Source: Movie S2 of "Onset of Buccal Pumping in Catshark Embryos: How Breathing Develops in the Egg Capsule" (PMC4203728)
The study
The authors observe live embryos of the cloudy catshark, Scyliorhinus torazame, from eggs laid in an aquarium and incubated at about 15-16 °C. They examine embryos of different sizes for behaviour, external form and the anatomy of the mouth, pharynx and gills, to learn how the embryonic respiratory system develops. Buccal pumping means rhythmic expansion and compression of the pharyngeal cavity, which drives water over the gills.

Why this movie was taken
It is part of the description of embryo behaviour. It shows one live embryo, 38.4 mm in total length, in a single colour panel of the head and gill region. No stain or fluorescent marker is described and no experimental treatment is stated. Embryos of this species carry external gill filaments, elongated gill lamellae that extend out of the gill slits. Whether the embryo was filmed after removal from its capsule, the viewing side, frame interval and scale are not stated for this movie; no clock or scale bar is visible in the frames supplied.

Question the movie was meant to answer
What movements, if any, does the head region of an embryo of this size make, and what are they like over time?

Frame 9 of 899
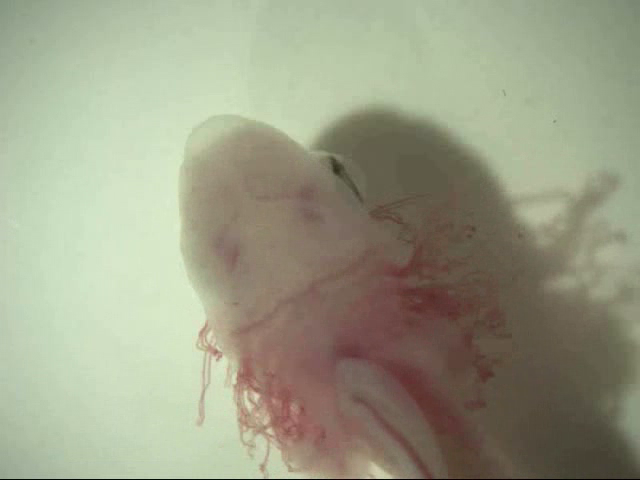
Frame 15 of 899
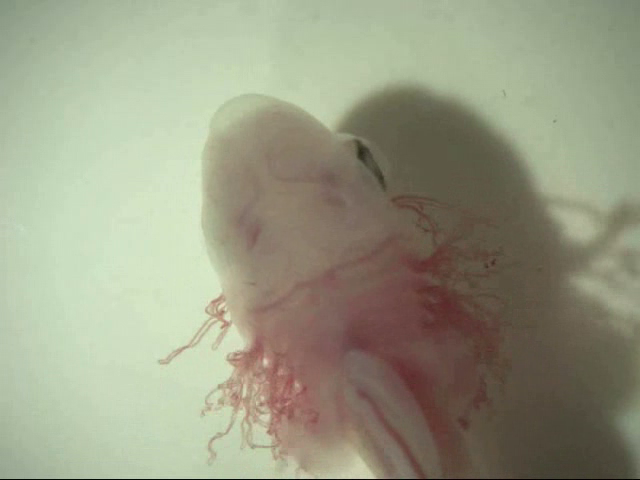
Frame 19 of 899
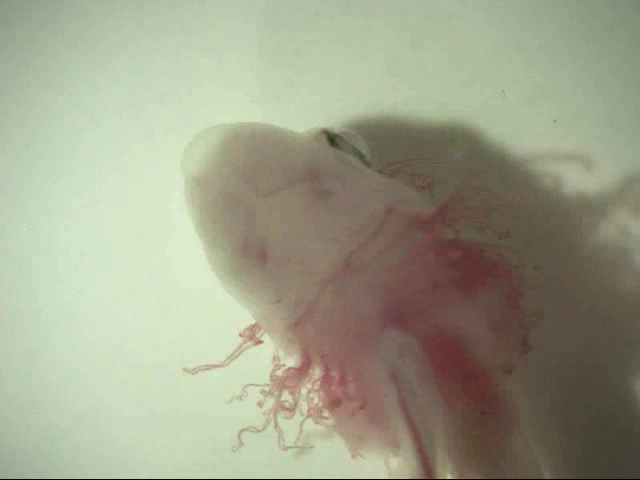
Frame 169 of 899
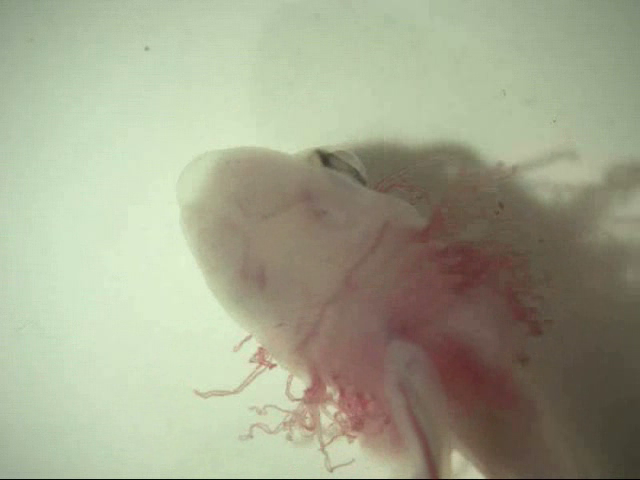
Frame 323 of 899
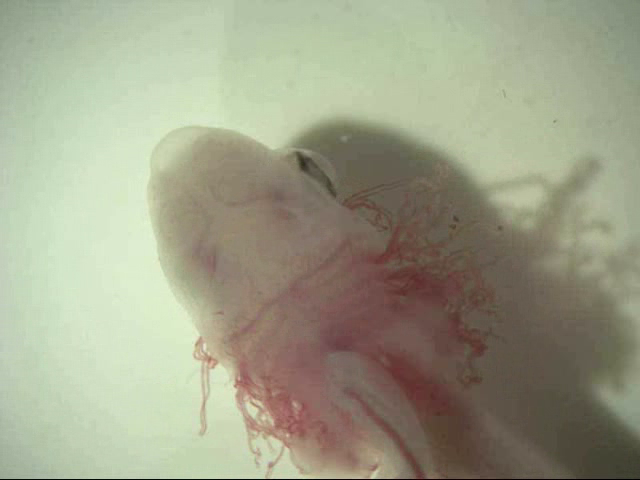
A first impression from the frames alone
A drifting particle acts as a natural flow tracer and moves steadily toward the snout. In the sampled frames from about 129 to 283 a small dark speck appears progressively nearer the snout (129, 154, 169, 180, 206, 231, 257, 283). Two other flecks behind the eye keep the same position throughout, so the camera is not moving. A second speck seems to approach in the same way between about frames 488 and 539. No note mentions these. They offer the only direct evidence in this movie of how fluid moves around the embryo. If bending draws water toward the head and past the filaments, the approach should quicken near the body and carry a ripple at the bend period. Steady drift with no ripple would point to convection or dish flow. That it is the same particle in each sampled frame is my inference.

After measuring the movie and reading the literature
Specks drift onto a swinging shark embryo's head
In one movie, eight of eight well-tracked specks drift toward a side-to-side swinging shark embryo and wobble once per swing, so water was moving onto its head, but whether the embryo itself drives that stream is untested.

A 38 mm catshark embryo has long external gills and is just below the size at which the authors first saw mouth pumping (39.0 mm). They propose that its swinging head helps gas exchange at those filaments, but measure no flow. Stray specks in their movie let us ask what the water does.

First the limit. The test that would name the driver needs a still embryo, and this one never stops. The nearest available test went against swing-by-swing pumping: each swing advances specks by about 20 px, but larger swings advance them no further (r=0.07, 63 cycles). What follows is one embryo, seen on its left and upper sides only.

The reader's speck is one particle, caught in every available frame from 119 to 225 and followed over the head to about 337. It does not end at the snout. It passes across the head without being carried by the swing, so it lies at a different height. Its speed is 1.05 px/frame on approach and 1.5-1.6 over the head.

It is not alone. Eight of eight long tracks, entering at different times, run toward the embryo along headings spread over about 60 degrees. Five of eight clearly speed up before the swept zone; three do not. Equal speed and direction everywhere, the reader's refutation, is therefore not what is seen.

The predicted ripple is present. The head swings every 18.4 frames, and eight of eight tracks carry a 1.2-2.1 px ripple at that period (one only at p=0.04), against at most 0.29 px in seven fixed flecks. It peaks at a similar phase everywhere and is only slightly larger near the body, in six of eight. That suits a bulk oscillation of the water or partly a rocking dish; no dish-fixed mark exists to settle it.

In Movie S1 two specks also drift tailward at about 0.9 px/frame. That embryo pumps and shifts slightly, so it is no control, and a common tray current remains possible.

If S2 runs at S1's rate (its 21-frame mouth cycle matches 0.7 s in Fig 1B, hence about 30 frames/s), swings come near 1.6 Hz. Taking nostril spacing from Fig 6D, drift is roughly 0.6 mm/s; both are estimates.

I favour tail-driven inflow (50%) over background current (40%). The principle is known: skate embryos whip tails to renew capsule water, and larval zebrafish fins draw water to the body. A tracer record beside catshark external gills was not found, but key older papers were not open. The observation is confirmed; the cause is untested.

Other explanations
1. Background current in the tray or thermal convection from the lamp, deflected by the embryo, with swings adding a passive ripple: about 40%. For: no dependence on swing amplitude, steady speed in 3 of 8, similar tailward drift in S1. Water was constantly renewed while capsules were in the tray; the paper does not say so for the microscope footage. Against: headings differ by about 60 degrees and 5 of 8 speed up near the body, though deflection or specks at different heights could give part of this.
2. Dish or stage rocking by the embryo as the source of the ripple, not of the drift: about 25%, compatible with 1 or the main reading. For: common phase; the fixed flecks may sit on the optics and so do not exclude it. Against: simultaneous particles differ in ripple by 0.2-1.6 px, but some pairs are short or noisy.
3. Different particles mistaken for one: below 1% for the main speck.
4. Camera drift: excluded as cause of the drift; flecks stay fixed.
5. Self-propelled organisms: about 2%; all head the same way and share the ripple phase.
6. Settling or rising specks: vertical motion cannot be measured, but alone it would not give about 1 px/frame in the plane (inference).

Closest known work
Nearest opened: PMC4732404 (passages): little skate embryos whip their tails to pass water through the egg case, and tail-beat rate rises in hypoxia. Same function; it counts beats and does not show flow around head or external gills. What is left as new is a tracer record of water moving onto the head of one catshark embryo, with a swing-period ripple.
PMC4203728 (source, opened): same movie; proposes the benefit, no flow measurement.
PMC6219803 (passages): catshark stages in the egg case; tail wiggling, filament movement, regular right-left head movement; no flow in the passages read.
PMC4097112 (passages): review in which dye and modelling show larval zebrafish pectoral fins drawing distant water to the body; same principle, different organ and animal.
PMC4820825 (passages): trout head yaw coupled with respiration in swimming.
Thomason et al. 1996 (dogfish embryo ventilation) and Leonard et al. 1999 (skate pumping cost) were seen as citations only, not opened, and could hold closer flow data. Eight searches found no tracer record beside a catshark embryo's external gills.

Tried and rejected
A first linker lost most tracks and was replaced with a masked one; automatic tracks along the body edge were discarded by eye as false. A brightness edge tried as a dish-fixed mark is a broad gradient with 7 px residual and unusable. Automatic S1 tracking near the dish rim gave false tracks. The S1 flake follow is valid only where the flake is visible (about f563-899); its ripple is not used. A faint upper-right track was not recovered reliably. S1 as a still control failed: yolk stalk and snout edge also shift at the 21-frame mouth period. Drift against swing amplitude: no relation. Divergence: inconclusive. Rigid-motion test of the ripple: one short pair (tracks 6 and 29, 16 points) even anticorrelated in x (-0.46), longer pairs 0.39-0.80; not decisive.

